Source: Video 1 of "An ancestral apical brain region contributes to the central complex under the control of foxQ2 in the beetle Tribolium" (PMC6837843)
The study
The authors ask which cells express the gene Tc-foxQ2 in the developing brain of the red flour beetle Tribolium castaneum, where their projections go, and what the gene does, using antibody staining, RNAi and an enhancer trap line made by genome editing.

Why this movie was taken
It is live imaging of normal development, without RNAi, to check what was inferred from fixed embryos. The embryo is from a cross of the foxQ2-5'-line (EGFP in Tc-foxQ2 positive cells, including cells of the brain and stomodeum; green) with the AGOC #6 reporter (glial cells via the 3XP3 promoter; red). Light-sheet fluorescence microscopy, 10X. Left: dorsal view; right: lateral view, dorsal to the left. Anterior is up. Recording begins around the start of germband retraction, with one image every 60 min; the printed clock runs from 0 to 89 h (the caption says 80 h). No scale bar is given.

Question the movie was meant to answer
How do the marked cells and the head change in position and shape as the embryo develops?

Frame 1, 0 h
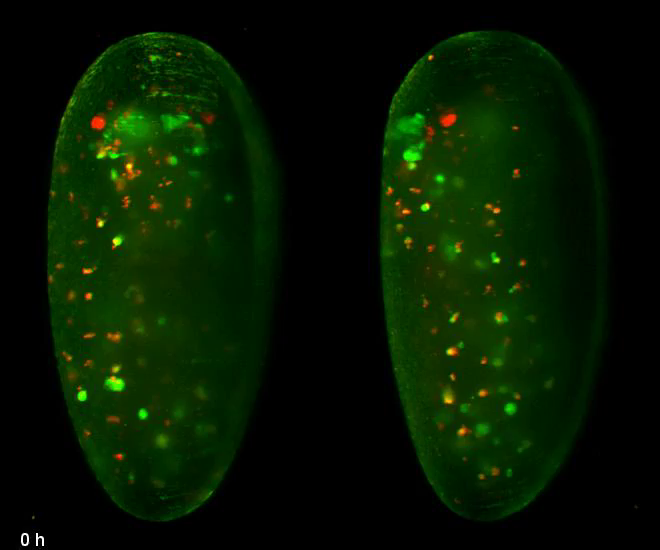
This is a whole beetle embryo in its egg, building a brain while the body takes shape around the yolk. FoxQ2 is a conserved transcription factor of the anterior head. Here, EGFP from the foxQ2 enhancer trap marks cells of the brain and stomodeum (the future foregut opening), while the 3XP3 reporter marks glia, which support and ensheathe neurons. EGFP is stable, so it can also persist in cells that have since lowered foxQ2. In insects generally, the extended germband shortens during retraction, its flanks then close dorsally over the yolk, and the head lobes are rearranged and condensed. Hourly imaging asks how the marked cells move through these changes without RNAi.

The embryo is now at about the onset of retraction, and its head domain is already regionalised. The strongest EGFP forms a broad anterior group with patches on either side of the midline, lying near the dorsal surface in the lateral view. In fixed Tribolium embryos of this age, foxQ2 is already split between the labral and stomodeal region and the neuroectoderm (PMC5592812), so these patches could be either, and position alone does not yet separate them. Compact 3XP3-positive spots flank them. Along the trunk, smaller foci carry EGFP, 3XP3 signal or both. Some may be early glia, but the overlap also fits autofluorescent yolk material or cell remains. No projections are resolved.

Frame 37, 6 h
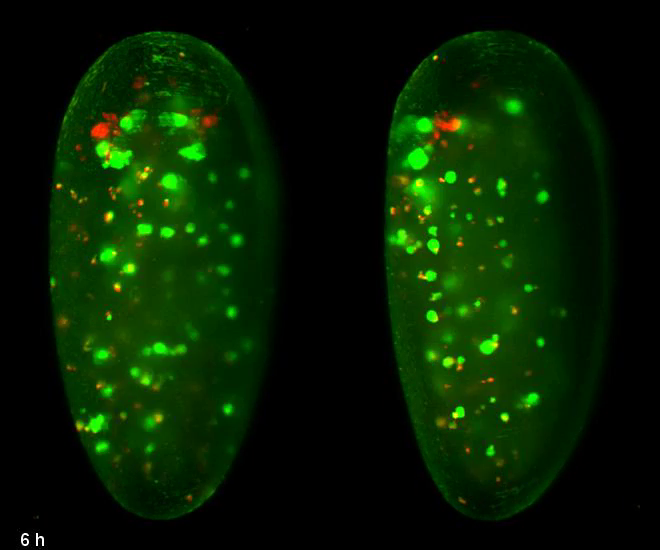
The foxQ2-positive head domain is consolidating while its cells stay at nearly the same level in the egg. The diffuse anterior EGFP has resolved into two pairs of brighter groups, one near the midline and a second just behind it and farther out. This could reflect cells packing together, EGFP accumulating as the enhancer stays active, or both; hourly whole-embryo views cannot separate these. The 3XP3-positive spots keep flanking the anterior pair, and smaller foci now lie beside them, perhaps newly expressing glia.

Along the trunk, many more rounded EGFP bodies appear within the first few hours, and many change place from one hour to the next. Such movement argues against stationary neural cells. They are probably yolk globules: in other Tribolium enhancer-trap lines, EGFP-bearing globules wander near the yolk surface and sink again, often within an hour (PMC4117572, PMC4786423). Migrating blood cells remain possible, and the EGFP need not mean foxQ2 activity. The germband's edge does not yet stand out from the yolk, so retraction itself cannot be measured here.

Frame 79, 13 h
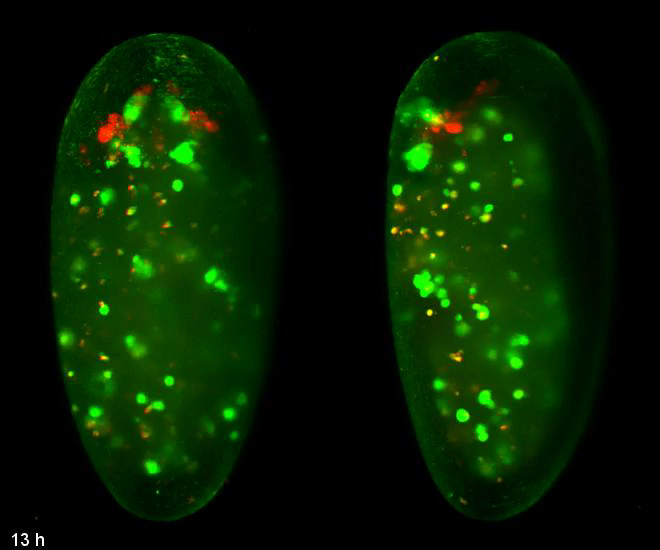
The head primordia are rearranging more than they are travelling. The rear pair of foxQ2-positive groups draws in toward the midline, narrowing its gap by roughly a third, while the front pair shifts forward by about 2% of egg length and turns from crosswise to lengthwise. This is a gradual drift over several hours, as expected if the head lobes are condensing and their tissue is folding or rotating, carrying the cells along. Part of the narrowing on one side reflects the loss of a separate bright body beside the rear group by about 8 h. Flanking 3XP3-positive clusters keep pace, and 3XP3 signal strengthens ahead of the front pair, suggesting that more glia have switched on the reporter or moved into view.

The germband's tail now shows itself on the opposite side of the egg from its trunk. From about 10 h a dim wedge, free of yolk fluorescence, lies along the dorsal surface of the rear half, its front tip near 56% of egg length. This is probably the end of the extended germband, folded round the rear pole onto the yolk. The yolk also shows a clearer ventral boundary, bordered by a darker band that fits the rest of the germband. Many EGFP-positive bodies change place between hourly frames and briefly cluster, so they remain mobile or carried.

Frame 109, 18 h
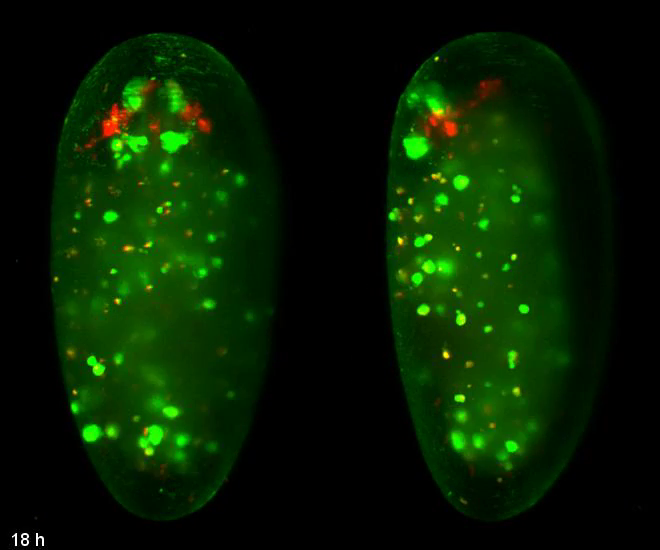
The head primordia keep condensing, and the head tissue is now also creeping forward. Both foxQ2-positive pairs shift toward the anterior pole by about 2–3% of egg length, and the rear pair closes in until its gap roughly matches that of the front pair. Because both pairs move together over several hours, the head tissue is probably carrying its cells rather than each cell migrating, although some forward shift could come from the head tilting.

The 3XP3-positive clusters come slightly closer together and look less compact. One has a thin strand running outward, and a small new spot lies between the foxQ2 pairs, perhaps spreading glia or newly expressing ones.

At the rear, the dim dorsal wedge shrinks backward, its front tip passing from about 56% to 60% of egg length, which fits a germband tail beginning to retract toward the rear pole. In the yolk, a tight dorsal cluster of EGFP-positive bodies breaks up, while others gather near the rear. A few bodies on the flank and at the rear persist for about three hours with only slow drift, so not all of them turn over quickly. That fits carriage by yolk but does not identify them.

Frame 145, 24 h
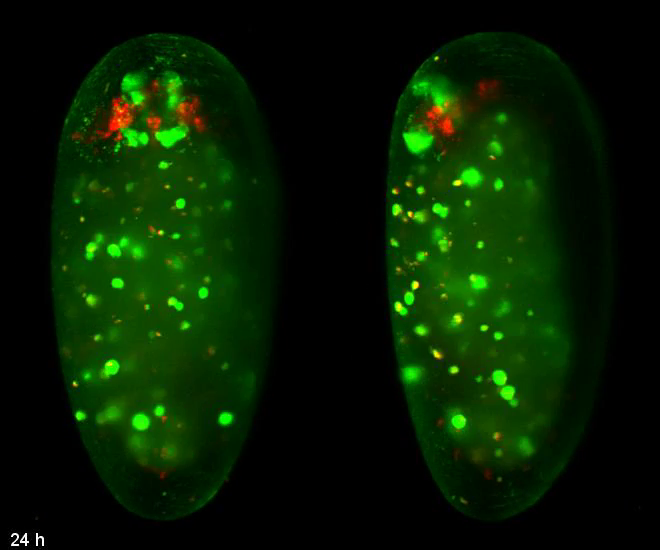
The head primordia have passed their main phase of convergence and are now compacting in place. The rear foxQ2-positive pair moves forward only about another 1–2% of egg length, and its gap narrows only slightly once one rear group has lost the loose EGFP bodies trailing behind it, by about 20 h. Those bodies probably dispersed or were never part of the group. The 3XP3-positive spot between the foxQ2 pairs becomes brighter and larger, while the flanking clusters look broader and grainier, consistent with reporter build-up and glia spreading among neurons, though individual processes are not resolved.

The germband is meanwhile visibly retracting: the dim dorsal wedge draws back from about 60% to 64–66% of egg length as yolk refills the space in front of it. At about 1% of egg length per hour, this is slow, steady tissue shortening rather than a jump.

The rear gathering of EGFP bodies disperses by about 21 h, and most bodies keep relocating. One elongated body carrying both signals stays nearly fixed for six hours while its neighbours move past. Wholesale yolk flow would be expected to carry both, so local movement fits better, unless this body is anchored at another depth.

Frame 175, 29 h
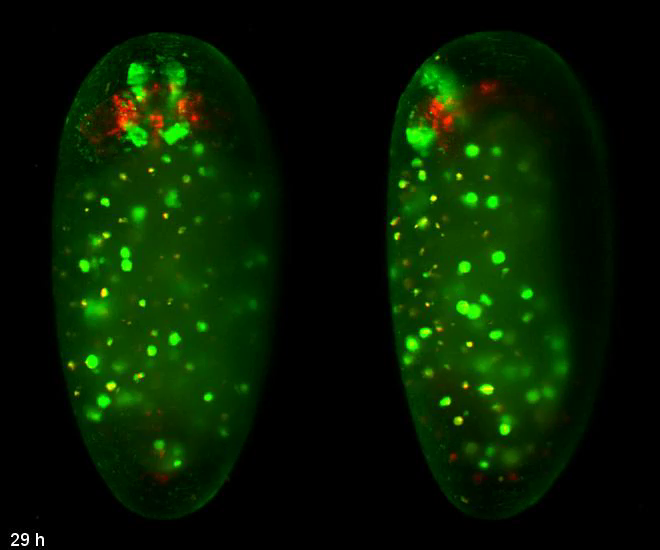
The head primordia are now holding their arrangement while they change shape, as expected if convergence has given way to local growth and packing. Both foxQ2-positive pairs creep forward by only about 1–2% of egg length, and the rear gap no longer narrows. Each front group becomes a short column with a bright tip and a tail running back between the glia, while the rear groups grow rounder or more oblique. The tail could be cells strung out by tissue folding or early neurites, which cannot be resolved at this scale. The 3XP3-positive cluster on one side edges toward the midline, so glia and foxQ2-positive cells stay in register.

The germband's tail makes its largest visible retreat so far, from about 65% to 76% of egg length along the dorsal surface, leaving a dim pocket near the rear pole. Retraction is therefore under way at roughly 2% of egg length per hour, while the head barely moves.

In the yolk, EGFP bodies keep redistributing, and several now lie along its rear ventral edge. On the flank, a body carrying both signals looks tailed at 25 h, and a rounder one sits nearly in the same place at 26 h. One object changing shape, or two different objects, would both fit, so this does not show a motile cell.

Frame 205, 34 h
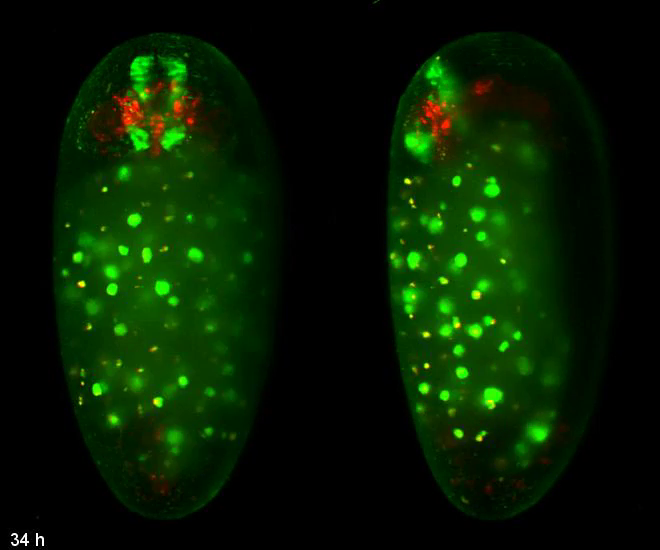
The head primordia are stretching slightly along the body axis: the front foxQ2-positive columns lengthen and edge forward by about 2% of egg length while the rear pair slips back by about 1%. Both views show this separation, so differential growth or folding of head tissue fits better than the earlier shared forward drift, though a small tilt remains possible. The front columns also sit a little closer together, and one rear group looks hollow from about 30 h, probably cells arranged around a weakly marked core. The 3XP3-positive clusters break into more distinct spots, and a faint 3XP3 band extends ventrally from the head, perhaps glia or other reporter-expressing cells deeper in the tissue.

At the rear, the germband's tail has retracted to about 80% of egg length. Small 3XP3-positive spots now line the midline inside this dim tissue, probably early glia of the tail's nerve cord, which faces outward where the tail curls over the pole.

In the yolk, a tight flank cluster of EGFP bodies disperses by 31 h. A double-positive body near the rear flank stays almost fixed, while EGFP bodies gather against it by 33–34 h and others nearby drift slowly rearward. Local adhesion is possible; chance overlap at different depths is too.

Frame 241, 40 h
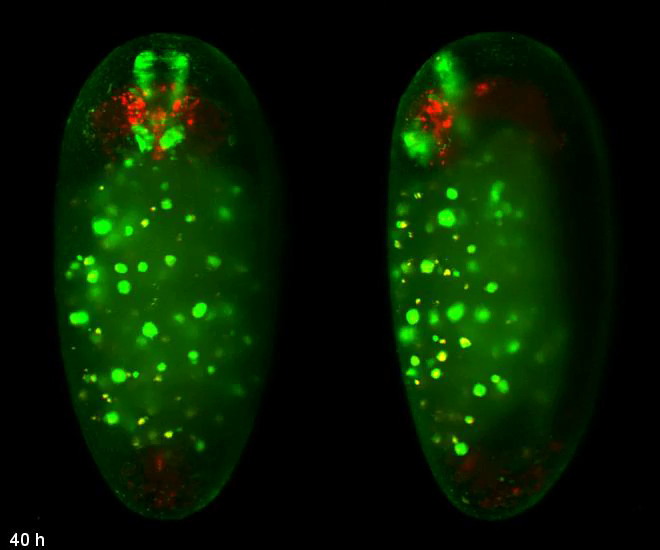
The head is still being refined slowly, with its front and rear foxQ2-positive domains behaving differently. The front columns extend forward by another 1% or so of egg length and become slimmer, and in the lateral view they also sit farther from the dorsal surface. This suggests tissue elongation or bending rather than simple forward travel. The rear groups stay at nearly the same level but draw slightly closer, forming a V across the midline. Such different movements, and the front columns' place at the anterior tip, suggest that these columns include labral or stomodeal tissue, while the rear groups are probably brain. The 3XP3-positive glia remain packed between them.

Germband retraction is probably ending. The tail's dim wedge passes 84% of egg length by about 36 h, and by 40 h a dim pocket lies instead at the rear ventral side, where the shortened body now ends around the pole.

Several large EGFP bodies can be followed for five or six hours, either almost stationary or drifting slowly together. This favours carriage by yolk or attachment for these bodies, while smaller ones still regroup. The rear-flank contact seen at 34 h separates within about an hour, so it was probably chance or brief contact.

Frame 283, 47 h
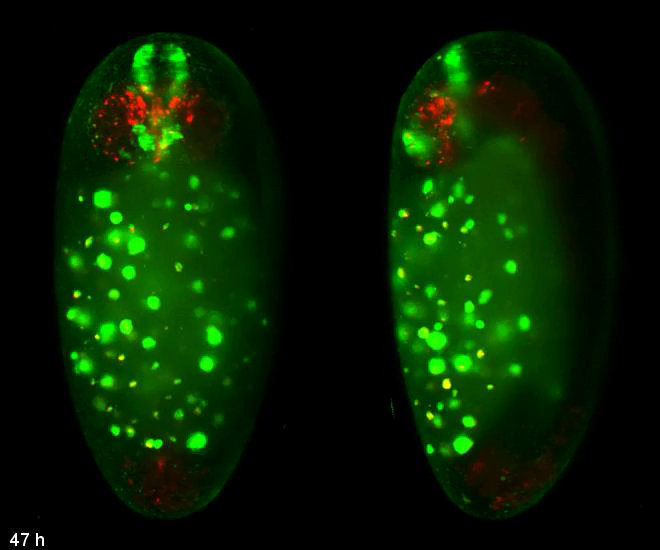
The head keeps refining in place, while its glia now spread over what looks like a rounded brain lobe. 3XP3-positive spots extend outward and rearward from the central cluster on one side, tracing part of a curved outline. Glia spreading along the brain surface, or newly switching on the reporter there, would both fit; the dimmer opposite lobe may simply be imaged less well. The rear foxQ2-positive groups stay level but split into smaller clumps mixed with 3XP3 spots, suggesting cells being partitioned as neuropil and glia expand. The front columns advance by only about 1–2% of egg length and bow around a dark midline, as expected if they flank labral or stomodeal tissue.

Behind the head, the yolk gains a sharper, domed front edge, probably as embryonic tissue encloses it. Trunk EGFP bodies gradually become more numerous and larger through about 46 h, possibly by uptake, coalescence or movement into view. Several on both flanks persist with slow drift, whereas a rear cluster at 44 h soon loosens.

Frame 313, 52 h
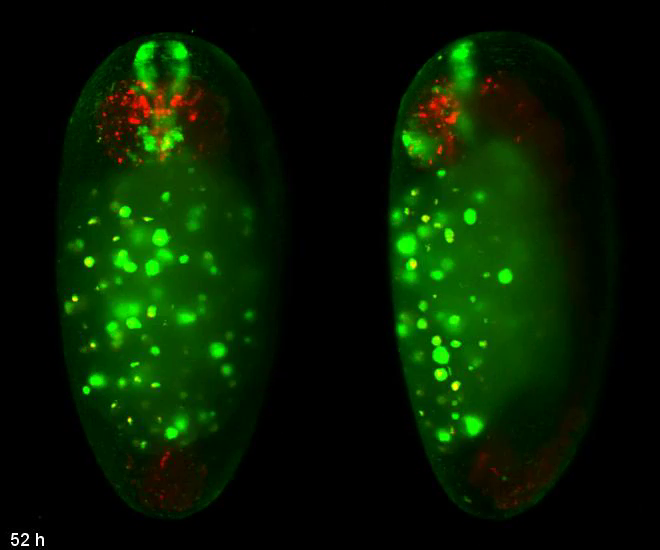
The head is now mostly differentiating in place, with little tissue movement. 3XP3-positive glia form a short crosswise bridge between the two sides of the brain, behind the front foxQ2-positive columns. They may be lining a forming commissure, though no axons are labelled here that would show it. The rear foxQ2-positive groups keep their level but loosen into smaller, dimmer clumps among the glia, consistent with cells spreading apart or EGFP declining. The front columns creep forward by about 1% or less of egg length, and their bright tips arch toward the midline, which still fits labral or stomodeal tissue.

The yolk's domed front edge is now visible from dorsal too, and the EGFP bodies have drawn back from both ends of the yolk, probably as surrounding tissue encloses it. One large rear body moves steadily inward and forward over five hours, while flank bodies drift differently; local flow or independent movement fits better than whole-yolk rotation. A 3XP3-positive midline streak at the rear sharpens. It lies on the tail, and faint 3XP3 signal continues from it round the rear pole to the ventral side, so it is probably the end of the nerve cord.

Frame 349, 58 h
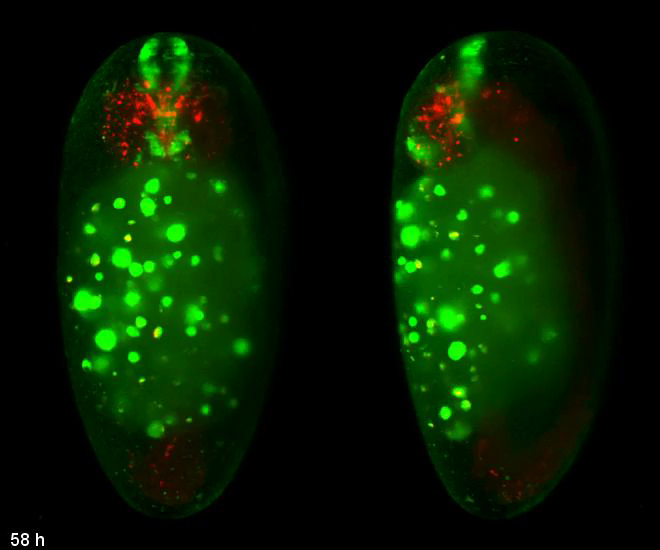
The head is settling into a stable layout while its labral or stomodeal tissue keeps bending. The front foxQ2-positive columns stay at almost the same level but break into brighter segments and, in the lateral view, move ventrally, away from the dorsal surface. The rear foxQ2-positive groups keep their place but stay speckled and lose about another fifth of their EGFP signal in both views, while the front columns change less. General bleaching would dim both, so a local decline of EGFP, or these cells sinking deeper, fits better. 3XP3-positive strands now converge obliquely on the crosswise bridge, and EGFP overlaps there. Glia arranged along fibre tracts would fit, but the overlap could be cells at different depths.

The yolk broadens at the front and abuts the back of the head, and EGFP bodies reach this edge while thinning at the rear. Embryonic tissue closing around the yolk is probably reshaping it. Larger EGFP bodies now predominate, suggesting coalescence or uptake. One front body drifts slowly sideways while a double-positive body mostly drifts rearward, so transport remains local.

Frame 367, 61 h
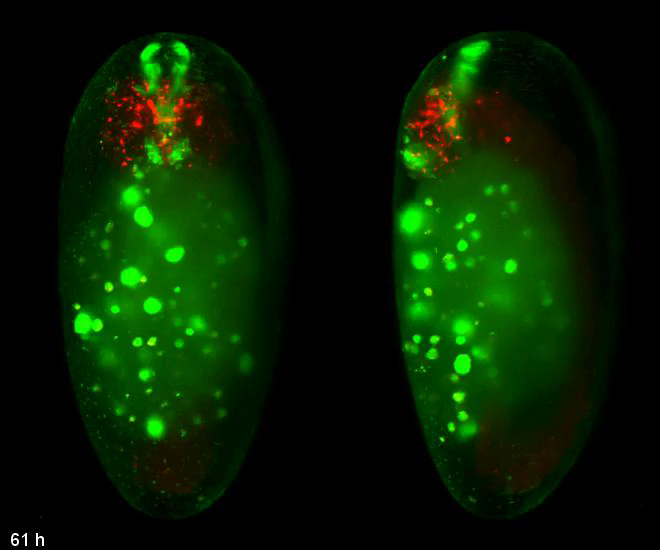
The membranes that enclosed the embryo are now probably opening, and the head and yolk are displaced with them, abruptly between 60 and 61 h. Until 60 h, fine EGFP dots lie scattered under the eggshell over head, flanks and rear pole alike, as expected of marked cells in the serosa, the outer membrane. At 61 h they are brighter and denser along the flank and rear, as if the sheet has begun to contract. In Tribolium this membrane ruptures beneath the head and pulls back dorsally, well before the first muscle twitches (PMC4117572, PMC3828757).

The rear foxQ2-positive groups and nearby glia move rearward by about 1–2% of egg length and closer to the dorsal surface, while the tips of the front foxQ2-positive columns stay near the anterior pole but also swing dorsally. The columns look slimmer and more hooked, so the tissue joining these regions is probably stretched or bent.

Many EGFP bodies in the front and middle of the yolk move rearward by about 4–6% of egg length in that hour, whereas a large rear body stays put. This is bulk displacement against a restrained rear, unlike the local transport before it, and a contracting membrane could supply the force. The yolk narrows and a dark gap opens behind the head. The crosswise glial bridge persists.

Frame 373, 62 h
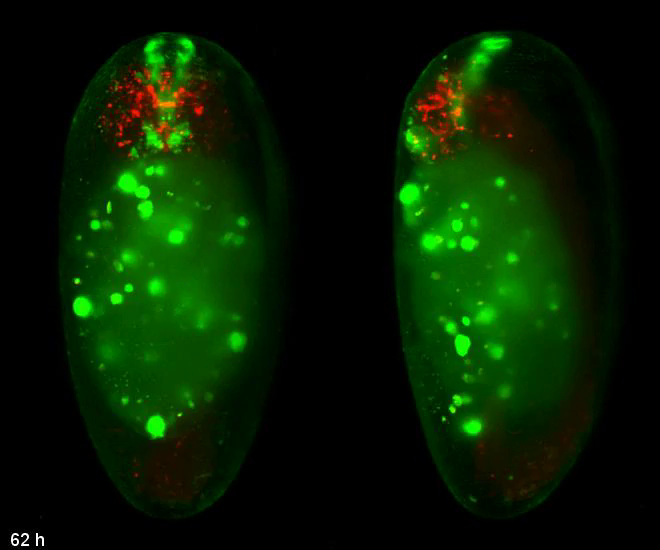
The membranes have now pulled away from the rear pole, and the embryo springs back. The fine EGFP dots that covered the rear pole at 61 h are nearly all gone, and a dark gap opens along the dorsal surface of the yolk. This fits the serosa withdrawing over the tail and contracting toward the back, a step that in other Tribolium embryos is quick and visibly squeezes the abdomen (PMC4786423).

Once that load shifts, the displacement reverses. The rear foxQ2-positive groups and the crosswise glial bridge move forward together by about 2–4% of egg length, and many front and middle EGFP bodies advance by about 3–4%. The large body at the rear of the yolk again hardly moves. The front foxQ2-positive column tips advance only slightly but swing ventrally, as expected if returning head tissue relaxes or tilts the stretched region.

Push and recoil within two hours therefore probably belong to one event, the passage of the withdrawing membranes, although hourly frames do not show the rupture itself. The yolk's rear end tapers, and several EGFP bodies near the dorsal surface farther back are no longer visible, probably displaced deeper. The glial pattern itself is largely preserved, so these cells are being carried.

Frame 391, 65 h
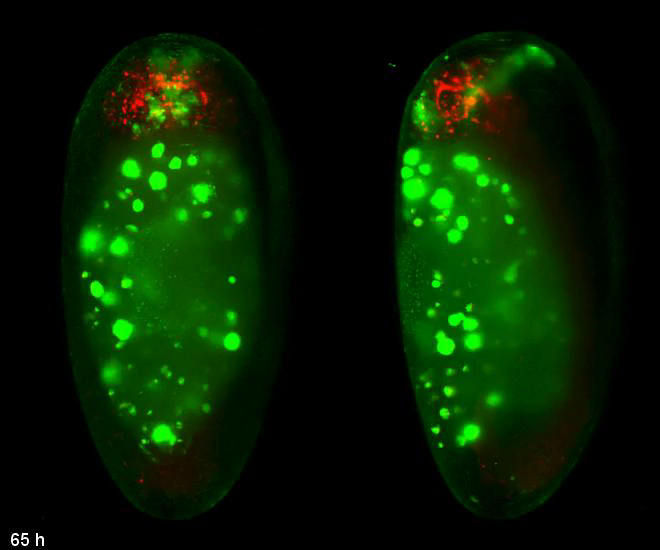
With its membranes drawn off, the head is tipping ventrally in a sustained movement. It starts weakly by 63 h and gathers pace over the next two hours. The rear foxQ2-positive groups and the 3XP3-positive glia advance by about 4–5% of egg length, while the front foxQ2-positive tips swing far ventrally. They dim in the dorsal view as they turn away, so this need not mean lost EGFP. The lobes bend as a connected unit, probably bringing the labrum and mouth region toward their ventral position. The timing suggests that rupture freed the head to turn, though the movie cannot show cause.

On the back, a regular field of fine EGFP dots stands out at 63 h as an oval plaque in the middle of the dorsal surface, set in from the eggshell. The same kind of dots had just left the poles, so this is probably the serosa gathered into the dorsal organ, the folded remnant of the membrane, rather than closing epidermis. By 65 h the dorsal gap around it refills and the plaque lies flatter.

The front of the yolk follows the head, and its EGFP bodies advance with it, while flank and rear bodies stay level, so the yolk is stretching.

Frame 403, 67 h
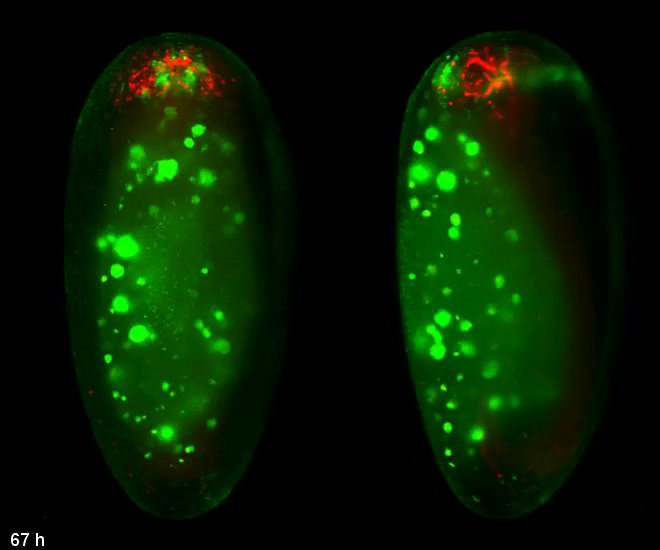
The ventral tipping of the head continues steadily and is now a rotation of the whole head. The rear foxQ2-positive groups and the 3XP3-positive glia advance by another 4–7% of egg length, spread over both hours, and shift ventrally. The front foxQ2-positive columns swing from oblique to nearly crosswise as their tips move back along the ventral side. The glia keep a ring around a dark core, probably sheathing neuropil, so the brain seems to be carried largely intact.

The yolk follows only partly: its front EGFP bodies advance about 2–4%, while middle and rear ones hardly change level. A narrow, dim neck opens behind the head, consistent with tissue stretching or closing there. Many flank bodies on both sides shift toward the dorsal midline as the yolk narrows, and the fine EGFP dots draw together into a longer midline strip. Together these fit the flanks advancing in dorsal closure while the contracted serosa folds into the dorsal organ between them. Muscle contraction is an unlikely source at this stage, since twitching normally begins well after membrane rupture (PMC4117572).

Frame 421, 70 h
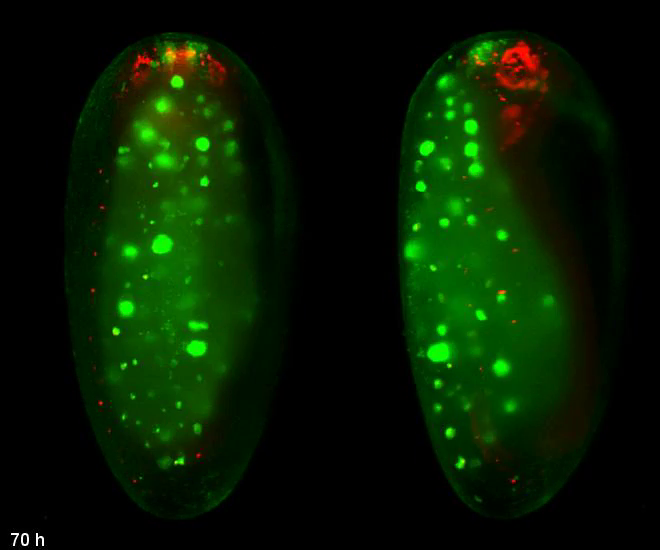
The head's ventral rotation is slowing as it rolls over the anterior pole. The rear foxQ2-positive groups advance by about 4% of egg length and shift clearly ventrally, mostly by 69 h. The glial ring travels with them, still intact. The front foxQ2-positive columns swing farther back along the ventral side and fade to a diffuse band, probably because they turn away or lie deeper, though declining EGFP is possible. A 3XP3-positive wedge emerges behind the brain, perhaps glia of the gnathal ganglia coming into view.

The tail of the nerve cord is moving too. At 67 h faint 3XP3 signal still forms a continuous hook from the ventral side round the rear pole onto the back; by 70 h the bend has cleared, leaving a ventral band that ends bluntly and a separate thin strip on the dorsal side. The cord is probably shortening forward; the strip's tissue is uncertain.

Small, often elongated 3XP3-positive spots appear along the trunk flank in a spaced row, about 6–9% of egg length apart. They are probably peripheral glia arranged by segment, either newly expressing or carried dorsally. Yolk bodies fill the neck seen at 67 h, so that gap was transient. Some mid-yolk bodies drift toward the dorsal midline from both sides, consistent with continuing dorsal closure.

